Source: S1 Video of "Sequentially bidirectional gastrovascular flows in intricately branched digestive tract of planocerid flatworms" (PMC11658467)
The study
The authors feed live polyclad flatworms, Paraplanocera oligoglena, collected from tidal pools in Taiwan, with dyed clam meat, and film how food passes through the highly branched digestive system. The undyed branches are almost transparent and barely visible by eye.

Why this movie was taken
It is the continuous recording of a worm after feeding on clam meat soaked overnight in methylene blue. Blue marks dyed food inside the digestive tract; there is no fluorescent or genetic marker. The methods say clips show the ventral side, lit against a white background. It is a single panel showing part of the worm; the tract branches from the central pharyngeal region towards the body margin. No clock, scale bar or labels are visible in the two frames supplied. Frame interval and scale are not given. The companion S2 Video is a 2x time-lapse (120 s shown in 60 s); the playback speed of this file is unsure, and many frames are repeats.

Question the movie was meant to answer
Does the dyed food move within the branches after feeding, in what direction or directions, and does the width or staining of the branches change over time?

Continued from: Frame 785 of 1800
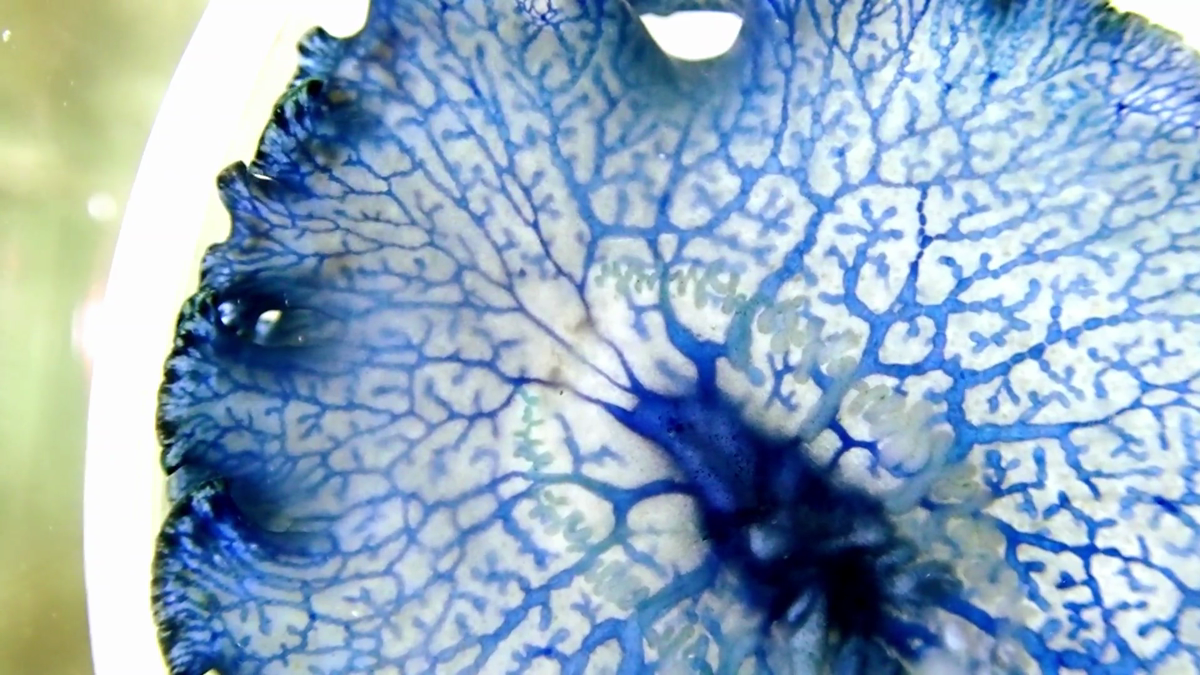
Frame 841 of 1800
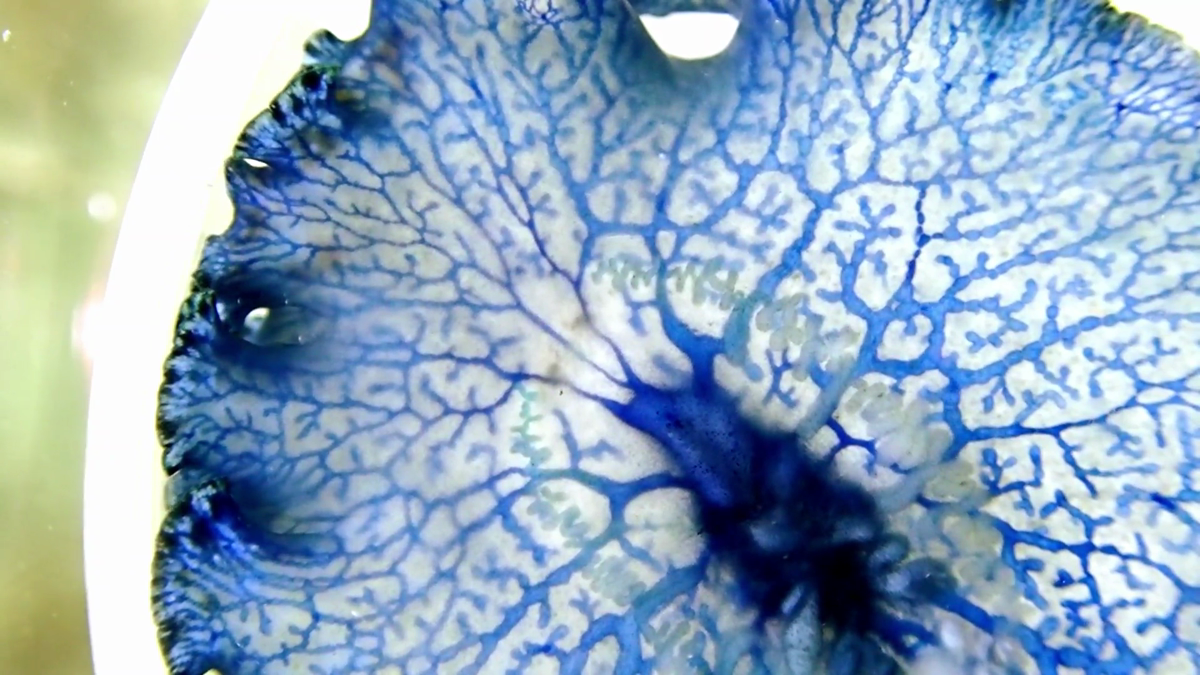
The gut starts squeezing one of its outer branches inward, toward the centre. On the flank away from the ruffled margin, a side branch running outward beyond the undyed coils becomes thin and dark, beginning in its outer part and extending toward the coils by the end. The links ahead of it, around a small loop of branches, become broader and paler. Narrowing behind and widening ahead is what circular muscle would produce by pushing contents inward, although no dense parcel can be followed. The slender beaded branch beside it holds its constrictions. The neck between the intestine and the fork, slender at first, begins to widen, so the route into the intestine is probably reopening.

Body-wall muscle reshapes the ruffled margin on its own schedule. The gap between two folds opens quickly early in the interval, holds, then partly closes, and the neighbouring lobe draws in late. The fine branches beneath shift slightly with the tissue but keep nearly the same calibre and staining. Folding may stir their contents, but this gives no sign that it drives flow toward the centre.

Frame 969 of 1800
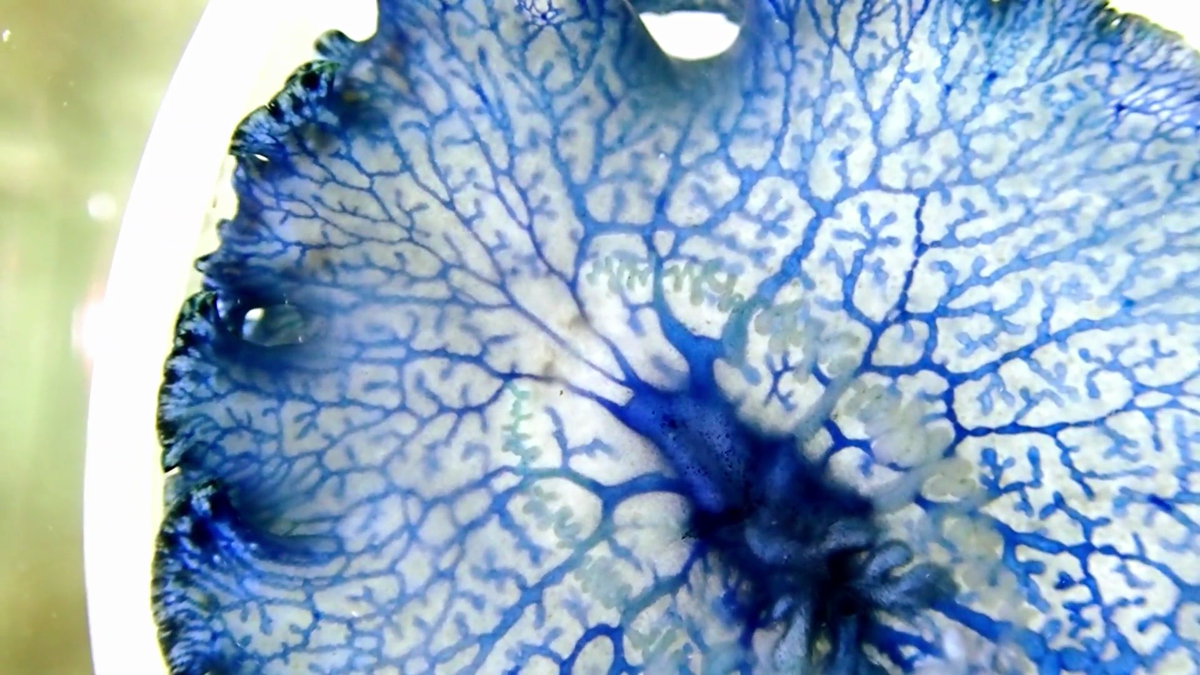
The gut drives a contraction inward through a group of branches on the flank away from the ruffled margin. The side branch that was already tightening closes as far as the undyed coils, and the slender beaded branch closes down to its junction with a small loop. The narrowing then passes around the loop and into the trunk that joins it to the centre, and all of these tubes stay thin and dark afterward. The clear tissue inside the loop grows as its walls draw in, and the coils hardly shift, so circular muscle in the gut wall explains this better than tilt. The order, outer branches before loop before trunk, is that of peristalsis toward the centre.

The neighbouring trunk that earlier carried a dense parcel stays broad and smooth throughout, so the wave is confined to one group of branches. The displaced fluid has probably gone inward: the neck ahead of the intestine widens and the speckled forward end looks slightly fuller, but no parcel marks the path. The ruffled pharynx also rearranges gradually, its folds separating and becoming easier to see, probably through its own muscle. That movement could press on the intestine and contribute to its apparent widening.

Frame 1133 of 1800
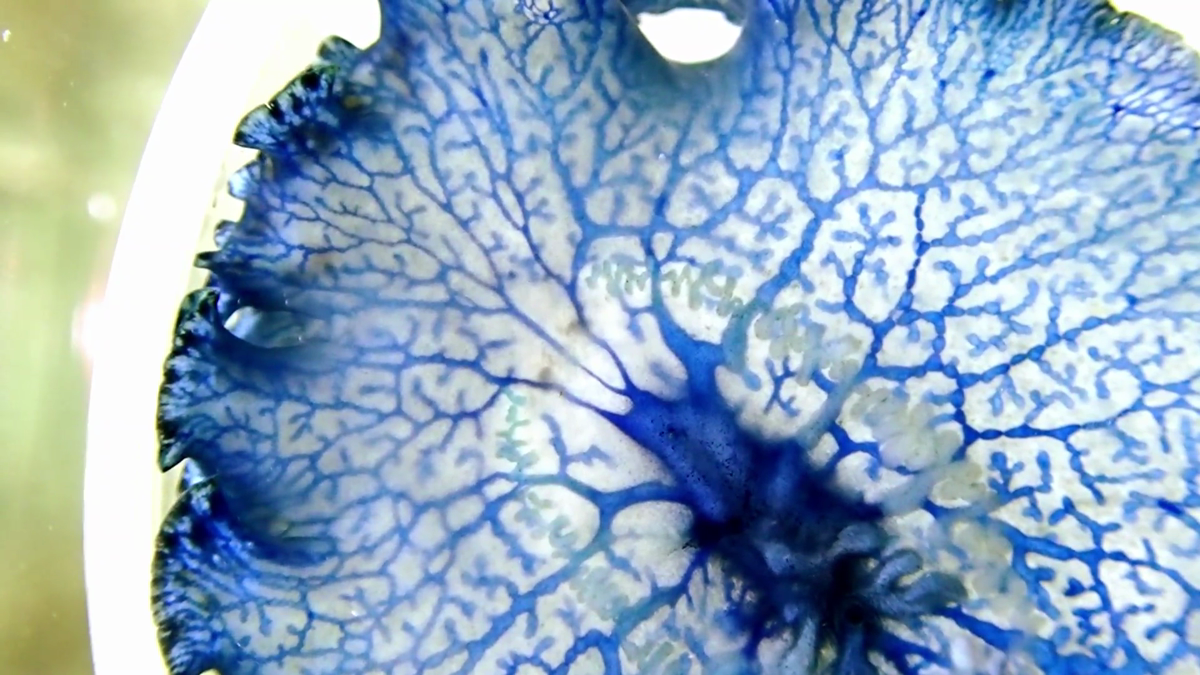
The worm's body-wall muscle is unfolding the ruffled margin, while the gut behind it changes little. A gap enclosed by two overlapping folds first loses its bright opening to the background, then lengthens slowly as the folds part. Nearby lobes also separate, turning small gaps into open notches at the edge. The thin trunks running inward from these lobes keep almost the same calibre and staining, so even sustained reshaping of the margin appears to move little food in them.

On the opposite flank, the broad trunk that had stayed open keeps its width beyond the undyed coils. The neighbouring group of branches that had just been squeezed remains narrow near the loop, while its outer side branch slowly regains some width, as expected if muscle relaxes first in the part that contracted first. No parcel can be followed, so refilling from either end is possible. The slender branch farther out still holds its beads. The pharynx keeps spreading its folds, and the intestine's forward end stays broad, consistent with a relaxed reservoir. Flow direction remains unresolved here.

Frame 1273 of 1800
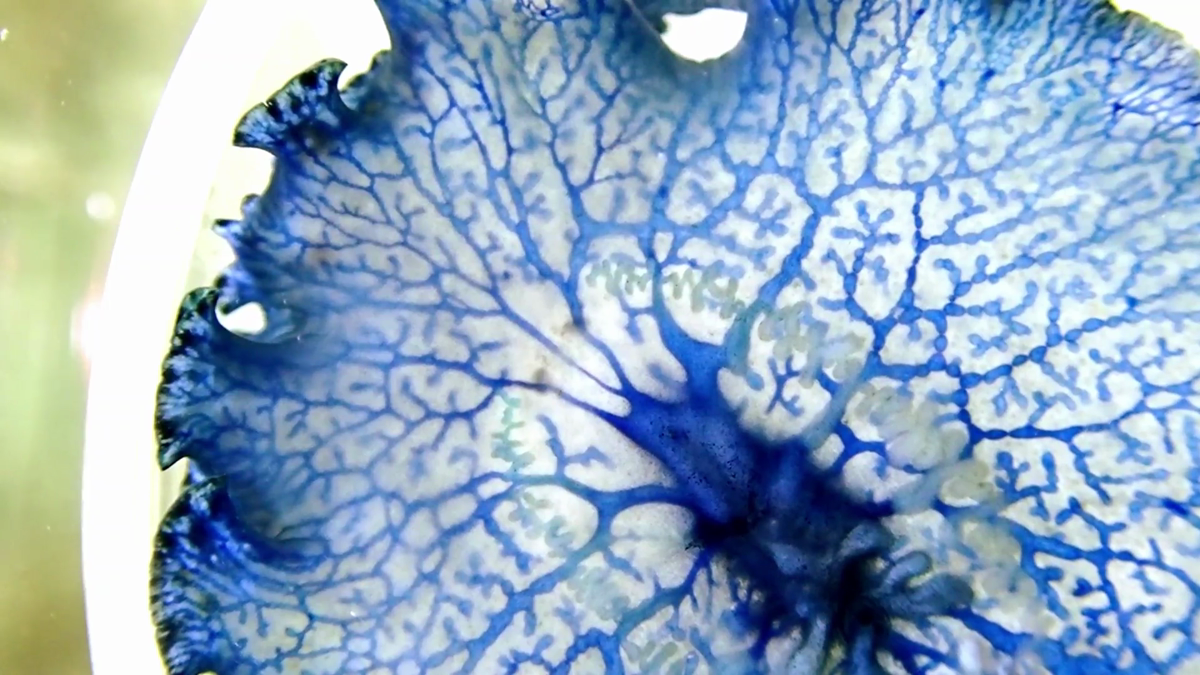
The worm's body-wall muscle keeps opening the ruffled margin, and this time a nearby gut trunk changes too. The two overlapping folds, which had been parting slowly, draw back until the background shows through a growing hole between them. A notch beside the next lobe widens early and deepens, while the small lobes between them pull apart. Most fine branches beneath keep their calibre, so unfolding still does not act like a general pump.

The exception is a long trunk running inward from this margin toward the undyed coils. One of its outer tributaries fills first, changing from narrow and dark to broad and pale below a small loop of branches, and the widening then travels inward to the junction and the stretch beyond it, which nearly doubles in width. Twigs farther out begin to narrow and darken as this happens. Dilute food is therefore probably being passed inward, with muscle relaxing ahead of it and tightening behind. Tissue stretch could contribute, but it would not easily produce this order.

On the opposite flank, some outer branches look more beaded, probably from local contraction. The intestine's forward end stays broad and speckled, still resembling a relaxed reservoir.

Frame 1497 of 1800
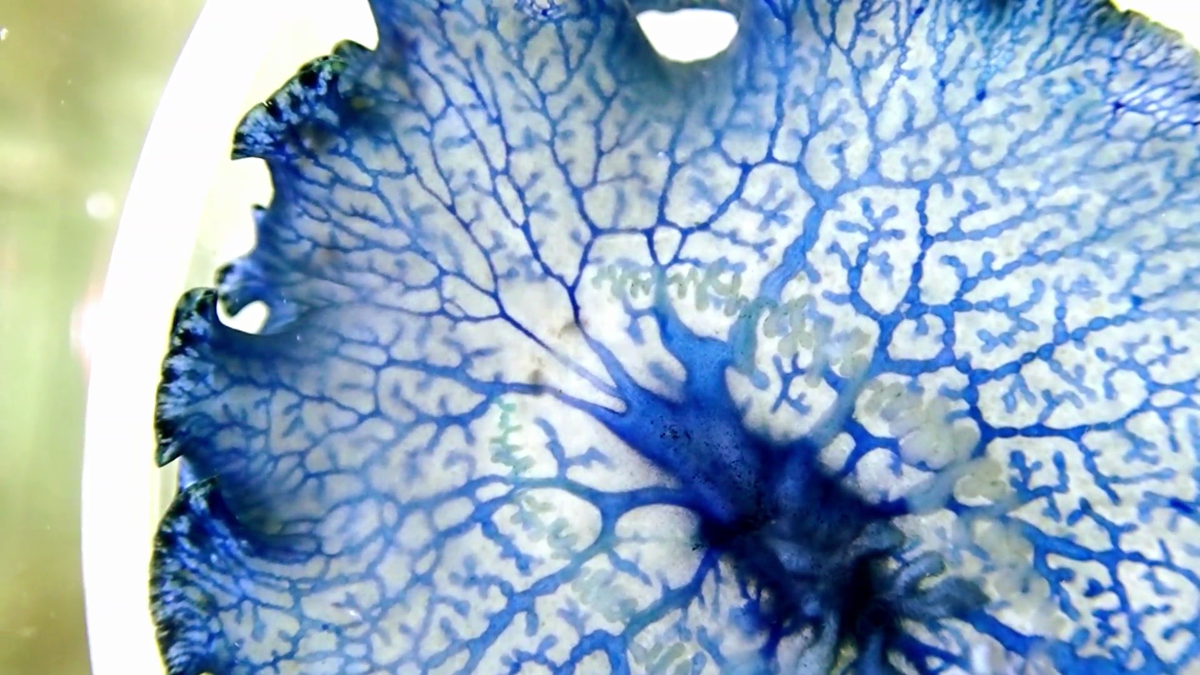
The gut now sends waves of contraction inward from the margin, the clearest peristalsis so far. In the trunk facing the ruffled edge, an outer stretch beside a small loop narrows and darkens first. The constriction then advances to the next junction and finally closes the neck near the undyed coils, which had stayed broad. The crosswise link and the branches just outside the coils tighten next, together with the arm that leads from them to the fork. The neighbouring long trunk follows later: it swells and pales while its outer twigs tighten, then closes in the same order, leaving its root beside the intestine still wide.

Closing behind and widening ahead is what circular muscle would do to drive fluid food toward the centre. As the branches outside the coils close, a dark patch collects in the inner stretch of that arm, so some dense food is probably being swept in with the fluid. The intestine's forward end becomes broader and paler, consistent with receiving diluted contents. A squeezed tube also looks darker along its whole length, probably because its dye-laden lining bunches up, and this differs from a parcel lying inside a wider tube.

A broad trunk beyond the coils widens meanwhile, so control remains local, and the margin changes too little to drive these waves.

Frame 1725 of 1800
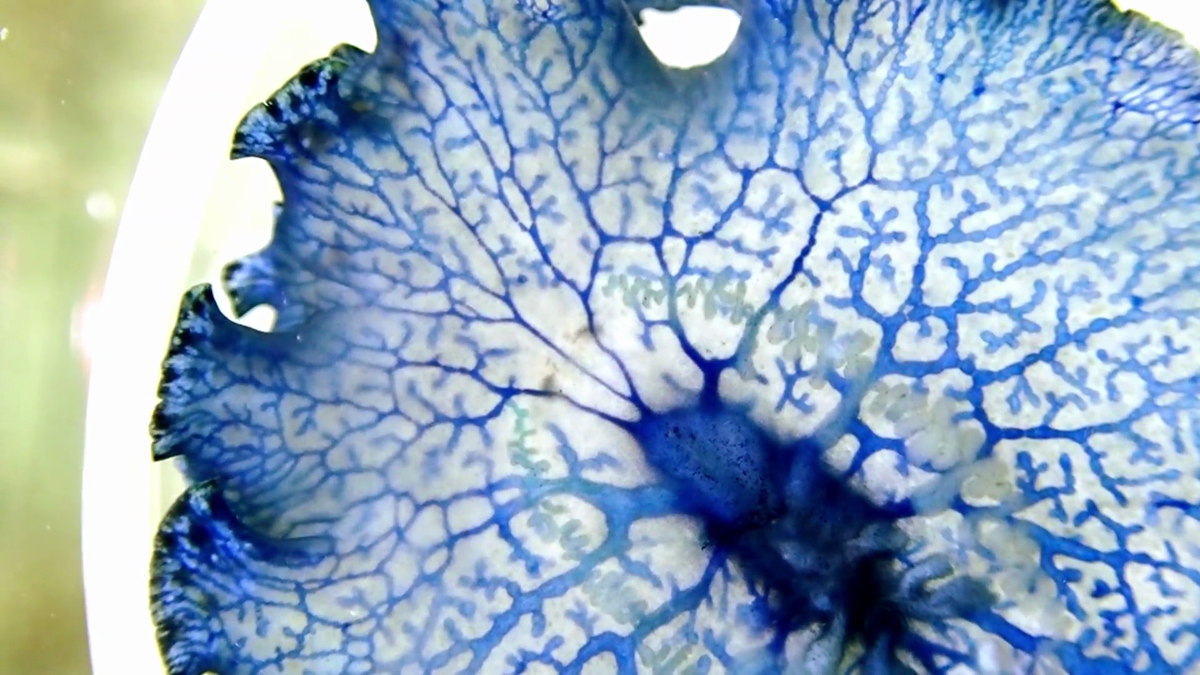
The gut carries its peristaltic wave all the way into the main intestine, giving the strongest evidence so far for inward transport. The broad trunk beyond the undyed coils narrows and darkens first in its outer part, then progressively closer to the centre. The two arms of the fork close next, followed by the intestine's forward neck, while the thin trunks facing the ruffled margin lose their wide roots. Ahead of the closure, the dark patch in the arm on the ruffled-margin side slides down to the fork, passes into the neck and merges with the intestine, so dense food as well as fluid is swept in. The wedge-shaped intestine becomes a compact, rounded chamber, as expected if circular muscle closes its inlets and gathers the contents behind them.

Late in this sequence, the lateral trunk beside the pharynx, on the ruffled-margin side, becomes broader and paler from its root outward. Fluid displaced from the forward intestine is probably escaping into it, so one set of branches empties inward as another fills outward, although local relaxation could contribute. The forward intestine is therefore an active pump, and not only the relaxed reservoir I described earlier.

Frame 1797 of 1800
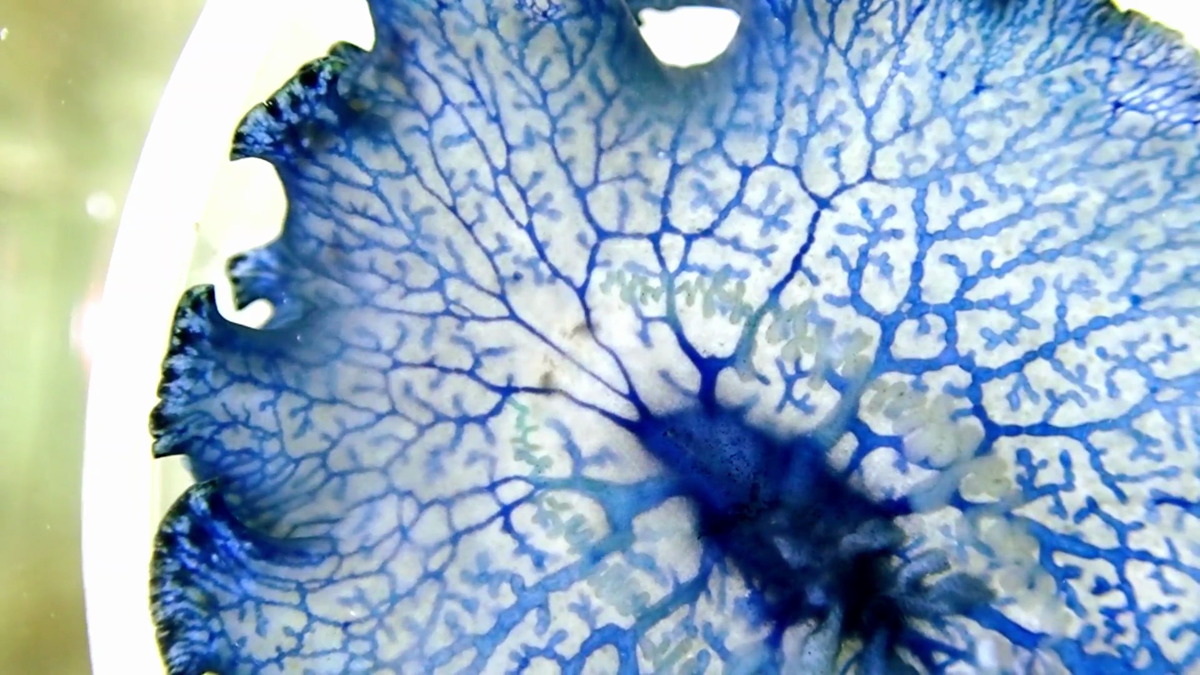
The main intestine now empties into the lateral trunk beside the pharynx, sending dense food outward by a different outlet. The rounded chamber gradually flattens into a narrower, darker wedge, probably as its muscular wall tightens around the remaining food. Dark material appears in the root of the lateral trunk on the ruffled-margin side, reaches its fork, and by the end a dark patch lies further out along one arm, near the undyed coils.

The trunk stays wide around this streak, so it is a moving food parcel and not a travelling constriction. That supports my earlier guess that fluid was escaping here. The forward neck and the thin trunks remain narrow, which would limit backflow and steer food into the open outlet.

The margin barely moves, so gut muscle is the likelier driver. With the preceding inward wave, this looks like a two-stroke cycle: some branches empty into the intestine, which then contracts and fills others.

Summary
The planocerid gut works as a network of muscular, closed-ended tubes that digests food and carries it around a body without blood vessels. Times are frame numbers, since frame interval and playback speed are unknown. The tract was already full at frame 1, with a dense parcel in the forward intestine. By 153 this parcel had crossed to the forward neck; by 289 it had travelled outward through the fork and beyond the undyed coils on the flank away from the ruffled margin. By 381 it had come back to the fork and crossed into the opposite arm, and by 505 it had moved outward there. Its first trunk then stayed squeezed until about 700, reopened, and stayed open until about 1550. A neighbouring group of branches closed from outside inward, with the trunk itself shut by about 920. Between 1273 and 1725 larger constriction waves ran from outer branches to the centre, swept a second parcel into the intestine and gathered the intestine into a compact chamber. By 1797 this chamber had flattened while the widened lateral trunk beside the pharynx carried a parcel outward. Body-wall muscle folded the margin throughout, mostly without matching changes in the trunks. Circular gut muscle is therefore the likely driver, although cilia cannot be excluded.

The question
Dyed food moves, and it moves both ways. Outward transport was followed at about 199–289, 381–505 and 1729–1797; inward transport at about 310–381 and 1528–1648. One parcel went out and came back along the same trunk, so branches are two-way. Constriction waves ran mainly inward (about 500–920 in one slender branch and its trunk, 1315–1700 in many), but one in the lateral trunk spread outward between about 87 and 345. Branch width changes reversibly: the forward neck is broad at 220, about a third as wide at 700, broad again at 1650 and narrow at 1725; the lateral trunk is wide at 1, slimmer at 381–1133 and wide again at 1797. Staining changes with width, narrow branches usually being darker. Net direction, true speed and dye uptake remain unknown.

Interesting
1. Branches darken as they narrow. A thinner column of evenly dyed fluid should look paler, so much of the dye may sit in the lining cells, or fluid may leave while particles stay. Moderate confidence; focus could contribute. Test by sectioning fed worms, or by feeding indigestible coloured beads alongside the dye.

2. One slender outer branch is wide at 381, tightly beaded at 721, still beaded at 1133, and smoother and wider by 1797, and its beading crept inward before the trunk it joins closed. Regular, reversible beads suggest repeated rings of muscle that can advance and then hold a squeeze. Moderate confidence; the companion movie of the margin also shows branches swelling into beads and thinning again. Test with phalloidin staining of muscle, and by seeing whether a muscle relaxant such as magnesium abolishes beading.

3. Neighbouring branches often act independently, yet late waves recruit many in sequence and end with one outlet open. The gut may switch between local and coordinated control, perhaps through its nerve plexus. Low to moderate confidence, since only one large cycle was seen, with a smaller one before it. Test with longer timed recordings, width kymographs for many branches, and nerve staining or blockade.

